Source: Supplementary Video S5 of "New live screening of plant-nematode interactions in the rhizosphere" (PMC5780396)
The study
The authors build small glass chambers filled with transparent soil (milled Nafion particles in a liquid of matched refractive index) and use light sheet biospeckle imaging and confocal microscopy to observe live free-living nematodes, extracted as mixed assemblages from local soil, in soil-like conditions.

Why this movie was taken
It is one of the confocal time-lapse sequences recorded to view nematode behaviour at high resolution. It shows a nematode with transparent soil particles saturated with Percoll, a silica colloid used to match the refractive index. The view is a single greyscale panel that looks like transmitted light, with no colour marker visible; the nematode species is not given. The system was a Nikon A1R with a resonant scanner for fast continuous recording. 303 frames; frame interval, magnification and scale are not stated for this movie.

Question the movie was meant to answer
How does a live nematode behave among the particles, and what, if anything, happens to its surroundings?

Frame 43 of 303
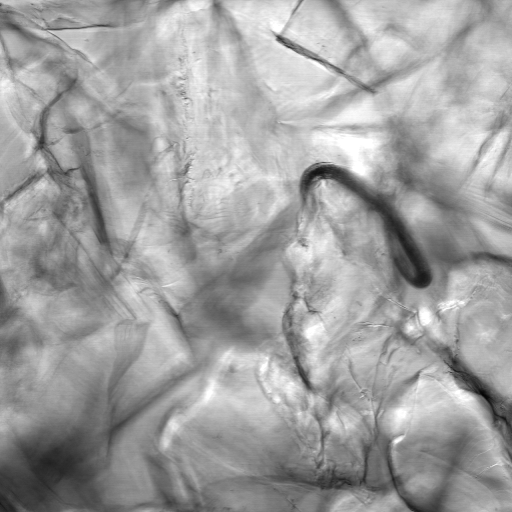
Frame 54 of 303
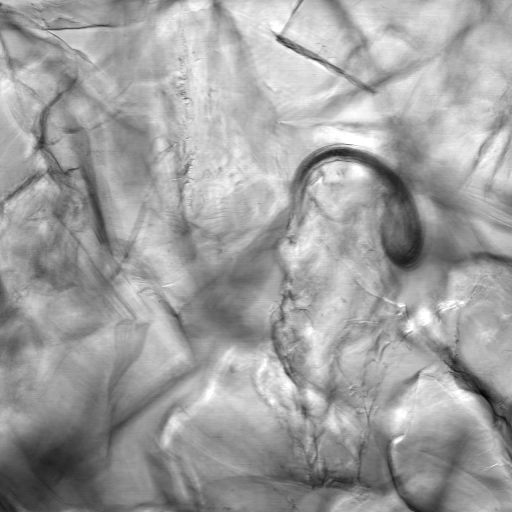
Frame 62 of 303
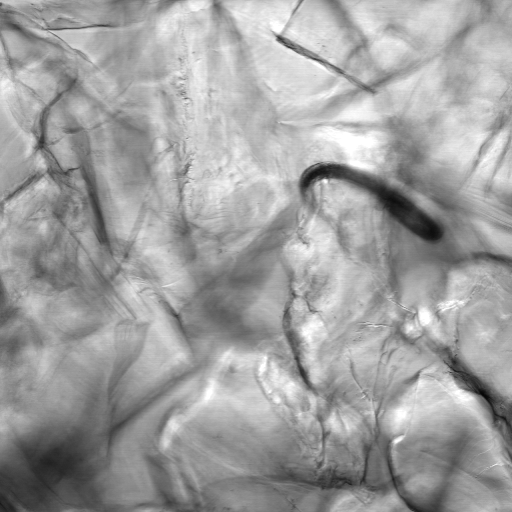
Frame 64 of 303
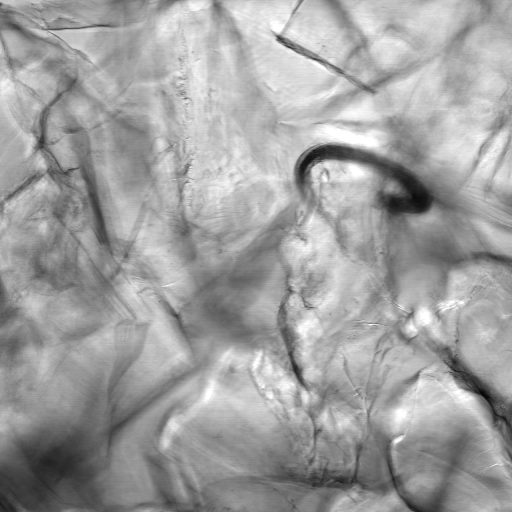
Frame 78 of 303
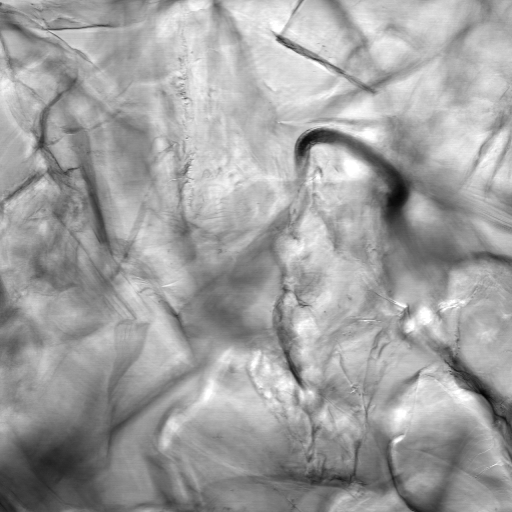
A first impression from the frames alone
The central cluster is loaded, stores strain for a long time, then recoils abruptly. The cluster is rocked in step with the fold pulses (43-70), and its base stays displaced by about a body width. It sits almost still for over 100 frames, apart from a small step at 161. At 198-200 the base jumps back most of the way, while its upper part stays displaced to the end. The worm left the cluster's flank at 79, so the held position does not need continuous pushing by the visible body. Inference: the piece is partly elastic and partly yielding, held by friction or a snagged contact, so a nematode could leave stored strain in soil-like material that is released much later. The recoil coincides with a limb reaching a nearby particle edge, so a remote contact may trigger it. A slow squeeze of Percoll, or a hidden part of the worm holding the piece, are alternatives.

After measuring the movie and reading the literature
Soil particle swings back after nematode shoves it
In one movie, a transparent soil particle displaced while a nematode folded beside it stayed displaced for about 130 frames and then swung partly back within four frames, turning about its tip; what held it and what released it were not tested.

What is missing comes first. No z-stack, worm-free chamber or needle push exists here, so cause is untested. The one available test, whether particle steps follow visible worm activity, was not significant (p=0.23 over 26 steps, 0.17 over 6 in the hold, 0.053 over 13 after the jump). Everything below is one particle and one large return.

The displacement sequence is real. Tracked on its left edge against fixed grains, the body sits at (15,11) px early, steps to (11,5) at frame 43, and reaches (0,0) by frame 70. It stays there within about 1.3 px until 158, shifts two pixels at 161, and jumps back at 199-202 by 3.5, 3.4, 1.0 and 0.7 px. Fixed grains do not make this move and no frames repeat.

The return is smaller than claimed: 22-44% of the distance to the early position in three patches. It is also different in kind. Two thirds of patches (282 of 425) fit a 2.9 degree rotation about the apex with net strain within 0.4%, whereas loading was mainly translation. The piece therefore does not retrace its path, and elastic recoil of soft material is not supported, though single steps gave up to 1.3% strain and out-of-plane strain is unmeasured. Three of nine later intervals share the apex pivot: this return and a small shift-and-back at 220 and 258.

Two explanations remain level. The worm, visible or hidden, may have held the particle: it stays beside the upper right shoulder after 79, and at 220 a straightening limb turns the particle. But only that one of three hinge events has strong worm motion, the bend region darkens rather than clears through the jump, and bigger worm moves at 143, 191 and 215-216 shifted the particle by 0.07 px or less. Alternatively a friction seat held it until nudged. A limb appears to reach an edge on the right before the jump, but the one tracked patch there did not move. Hidden forces also act: at 161 several grains moved without strong visible worm motion.

The source paper, the nearest known work opened, reports displacement of soil particles in one sentence; Figs 6 and 7 and the supplement show no hold or return. What is left as new is one untimed, unscaled delayed partial return. The only other movie with particles shows none shifting (0 of 1). Searches found related mechanics but no nematode case. Contacts that hold and then slip are ordinary physics.

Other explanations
1. Friction/geometric seat, possibly released by a nudge (40%). For: hold survives large worm sweeps; return x is near the frame 44-53 value for the lower patches; a limb appears to reach a dark edge near (450,255) by 196-198. Against or missing: n=1 coincidence; the only tracked patch on that side, (415,335), changes by 0.2 px or less at 197-203 and may be another grain.
2. Elastic strain inside soft material (about 8%). For: fast decelerating return. Against: net strain within 0.4% and return not retracing loading. Not excluded: a third of patches lie outside the fit, single steps show up to 1.3% (perhaps raster-scan skew, untested), and only in-plane strain is measured.
3. Percoll squeeze, settling, or other hidden forces (about 10%). For: pack-wide shift at 161, smaller ones at 234 and 290, without strong visible worm movement at 161. Against: at 199-203 fixed grains do not move with it.
4. Tracking, focus or splice artefact (about 2%). Against: checks.

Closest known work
Nearest: PMC5780396 (source, opened): reports that nematodes displace soil particles. Left as new: the held displacement and delayed partial return, in one event.
PMC8292388 (soil chips, passages opened): organisms alter pore space, ciliates push into aggregates and move them; nematodes obstructed by hyphae. Differs: no nematode loading or delayed return in passages read.
PMC4472233 (earthworm/root mechanics, passages opened): elasto-plastic soil model; plasticity spares earthworms from overcoming elastic rebound. Differs: earthworm scale, continuum theory, no delayed jump.
PMC12316979, PMC10556047 (stick-slip, listings only): held contacts that slip abruptly, no animal. PMC2430527 (C. elegans among agar posts, listing only). Seven searches found no report of a delayed return; coverage is openly licensed titles and abstracts only.

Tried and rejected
First tracker's 20 px range clipped the early displacement; repeated with 34 px. Diagonal-edge, bottom-corner and kite patches aliased or were lost. Step size versus worm activity, Spearman 0.07-0.16, all p>0.17. Circular-shift test not significant in any window; some of its events (213, 214) are sub-pixel tracking flickers. Bend-region darkness did not show the worm withdrawing before the jump; my earlier statement that the bend 'opens' was by eye and is not supported by that measure. Affine fits at 42-43, 53-58 and 59-60 were poor. cv2 unavailable. MOESM5: large residuals mainly on the worm or isolated patches on straight edges; a small mark at (760,300) shifted about 1.7 px early and did not return.

